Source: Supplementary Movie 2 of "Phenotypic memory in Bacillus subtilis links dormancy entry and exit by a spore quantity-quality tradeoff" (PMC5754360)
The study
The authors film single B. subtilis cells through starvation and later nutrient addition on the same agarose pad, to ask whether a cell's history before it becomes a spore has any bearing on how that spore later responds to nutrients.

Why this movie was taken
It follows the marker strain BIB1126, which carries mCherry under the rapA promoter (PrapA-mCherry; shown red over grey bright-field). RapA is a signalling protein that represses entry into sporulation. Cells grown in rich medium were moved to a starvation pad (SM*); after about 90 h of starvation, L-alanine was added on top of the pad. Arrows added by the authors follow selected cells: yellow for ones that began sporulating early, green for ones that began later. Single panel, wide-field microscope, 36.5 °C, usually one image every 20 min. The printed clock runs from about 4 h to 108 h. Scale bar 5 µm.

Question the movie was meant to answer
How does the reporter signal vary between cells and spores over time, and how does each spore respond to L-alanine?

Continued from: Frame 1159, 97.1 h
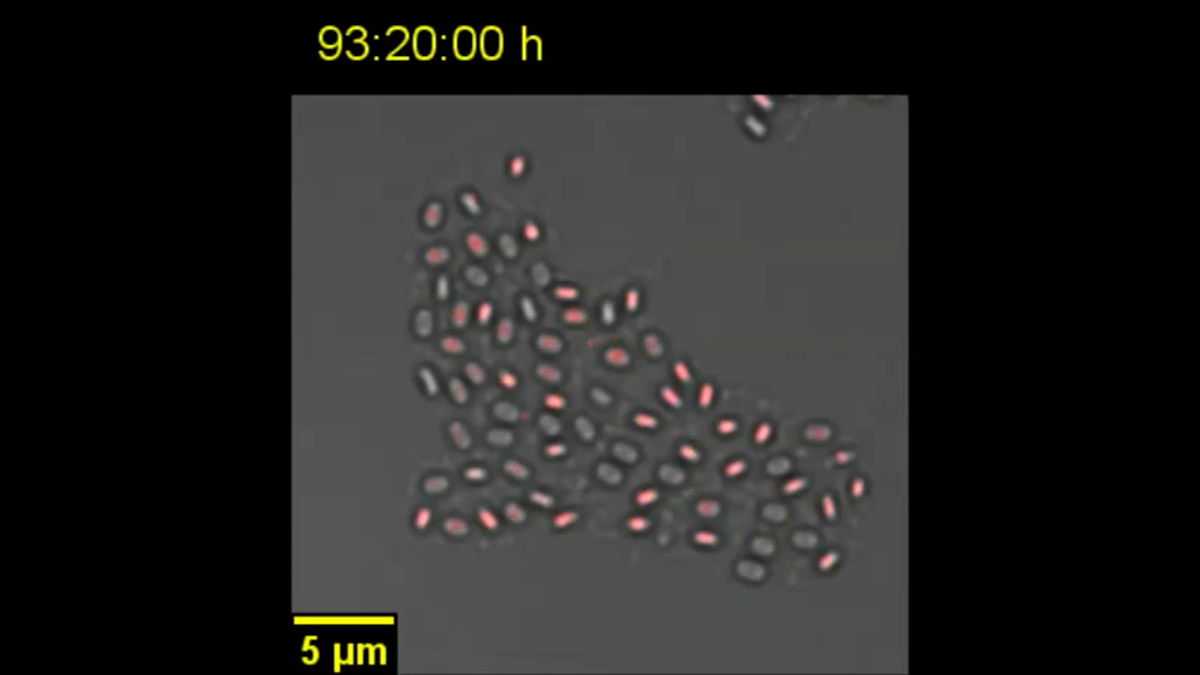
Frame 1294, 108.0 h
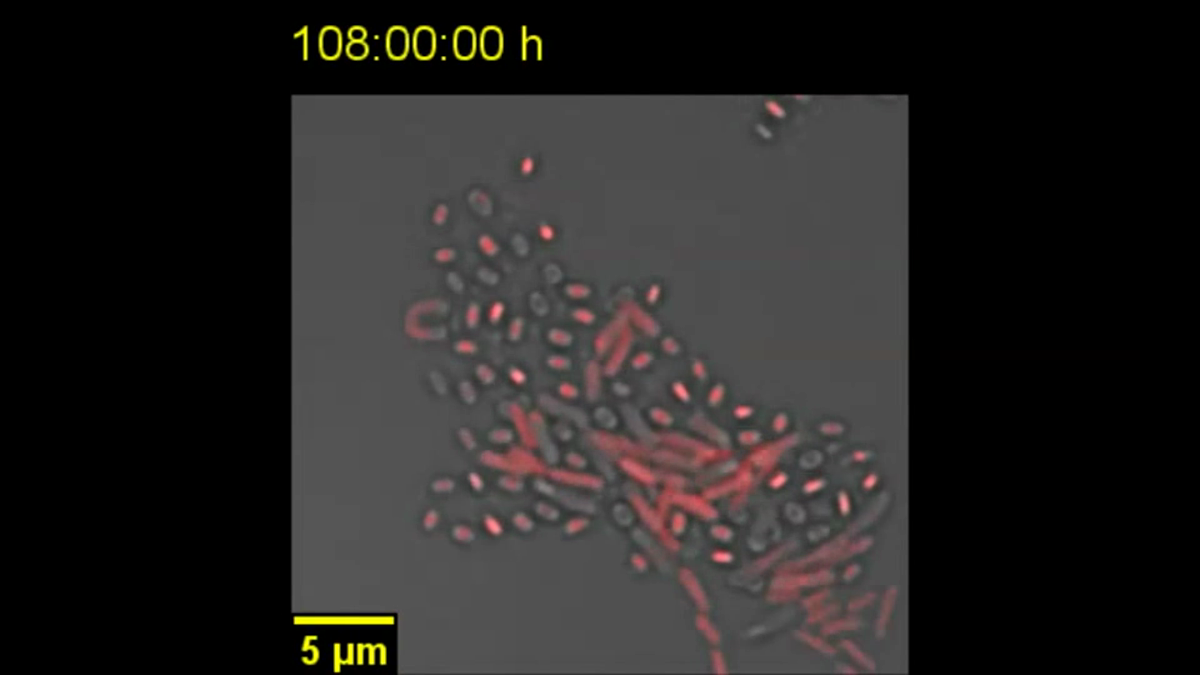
Germination and outgrowth now separate: most spores germinate, but only a few low-mCherry ones become growing cells. The last nearly colourless dormant spores germinate by 95:00 on the clock, and tinted ones follow until about 99:40. By 108:00 about 37 of 51 mCherry-bearing spores have lost refractility and only 14 stay bright, yet none visibly grows out. History therefore goes mainly with a delay in germination, but with failure at outgrowth.

The seven spores circled before the up-shift, all low-mCherry, are the ones seen to outgrow. Two elongate and develop a waist from about 98:40 to 99:20, rods emerge from the coats by 102:00 and divide within the next hour or two, and the last circled spore only opens at about 107:20. The upper circled spore germinated late yet outgrew, so germination lag does not set this outcome. Pale shells left behind are probably empty coats, and a C-shaped cell at the left edge may have its ends held by coat halves. About thirteen other low-mCherry spores germinated without growing out, so low reporter is not sufficient. In related work, alanine dehydrogenase (Ald) packed into spores helps them grow out on L-alanine, and early spores revive better regardless of age (PMC7784978); this movie does not report Ald.

The rods are nearly dark until faint mCherry appears at about 105:20 and rises unevenly by 108:00. Their spores carried almost none, so rapA must be newly expressed, perhaps as crowding or nutrient limitation returns. One rod without mCherry gains a bright pole by 107:20, which could be a new forespore or an end tilted out of focus.

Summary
*B. subtilis* uses a phosphorelay to decide when starving cells become spores, and RapA delays that decision by draining phosphate from Spo0F. One short chain first grew into about a hundred cells. PrapA-mCherry appeared in a few cells from about 8 h on the clock and rose unevenly between neighbours. Low-reporter cells formed refractile forespores from about 13 h. Many siblings lysed, probably feeding the high-reporter cells, which kept dividing and began sporulating at about 21 h. Mother cells released late spores one by one, at a little over one per hour, until just after 84 h. Early spores stayed nearly colourless, while late ones retained mCherry, probably in the core. Both stayed dormant until L-alanine was added after 92:40. By 93:00 most low-mCherry spores had lost refractility, against about a quarter of mCherry-bearing ones; by 108 h about 37 of 51 of those had germinated too. Outgrowth began at about 98:40 to 99:20, only from low-mCherry spores; rods emerged by 102:00 and divided, and new cells expressed mCherry from about 105:20.

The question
Largely answered for this colony. Reporter signal varied strongly between neighbouring cells and tracked sporulation time: 29:00 shows nearly colourless early spores among bright rods, and 87:00 shows early colourless and late tinted spores persisting together. The response to L-alanine has two steps. Germination differed mainly in speed: at 93:00 about 15 of 19 refractile low-mCherry spores had germinated, against 13 of 51 mCherry-bearing ones, but most of the latter followed by 99:40. Outgrowth differed in outcome: the seven low-mCherry spores circled before the up-shift were the ones seen to grow out by 108:00, and no tinted spore did. Low reporter was not sufficient, since about thirteen low-mCherry spores germinated without growing out. The movie cannot show whether rapA expression, sporulation time, mother-cell nutrition or spore age causes the difference, and it follows essentially one colony. Related work found that early spores, marked by the same reporter, revive better regardless of spore age (PMC7784978).

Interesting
Germination and outgrowth separate. Most spores, including most tinted ones, turned grey and broad but formed no rod by 108 h, and one slow germinator still grew out. I am confident of the separation. A likely cause is too little alanine dehydrogenase, which related work links to outgrowth on L-alanine (PMC7784978), but nothing here reports it. Adding richer medium later, or imaging an Ald reporter in each spore, would test this.

Mother-cell lysis is poorly coupled to forespore appearance. Two arrowed cells kept their mother cells for about 22 h after the forespore appeared, while the third released its spore after about 10 h. Late σK activity or autolysin supply may vary. I am confident of the variation; the mechanism is a guess. σK-dependent reporters in single cells, and *cwlC lytC* mutants, would test it.

Revived cells switch on rapA within hours of outgrowth, again unevenly. They came from spores with almost no mCherry, so synthesis is new. Crowding or nutrient limitation may be returning. ComX- or ComA-deficient strains, or fresh medium under flow, would separate these.

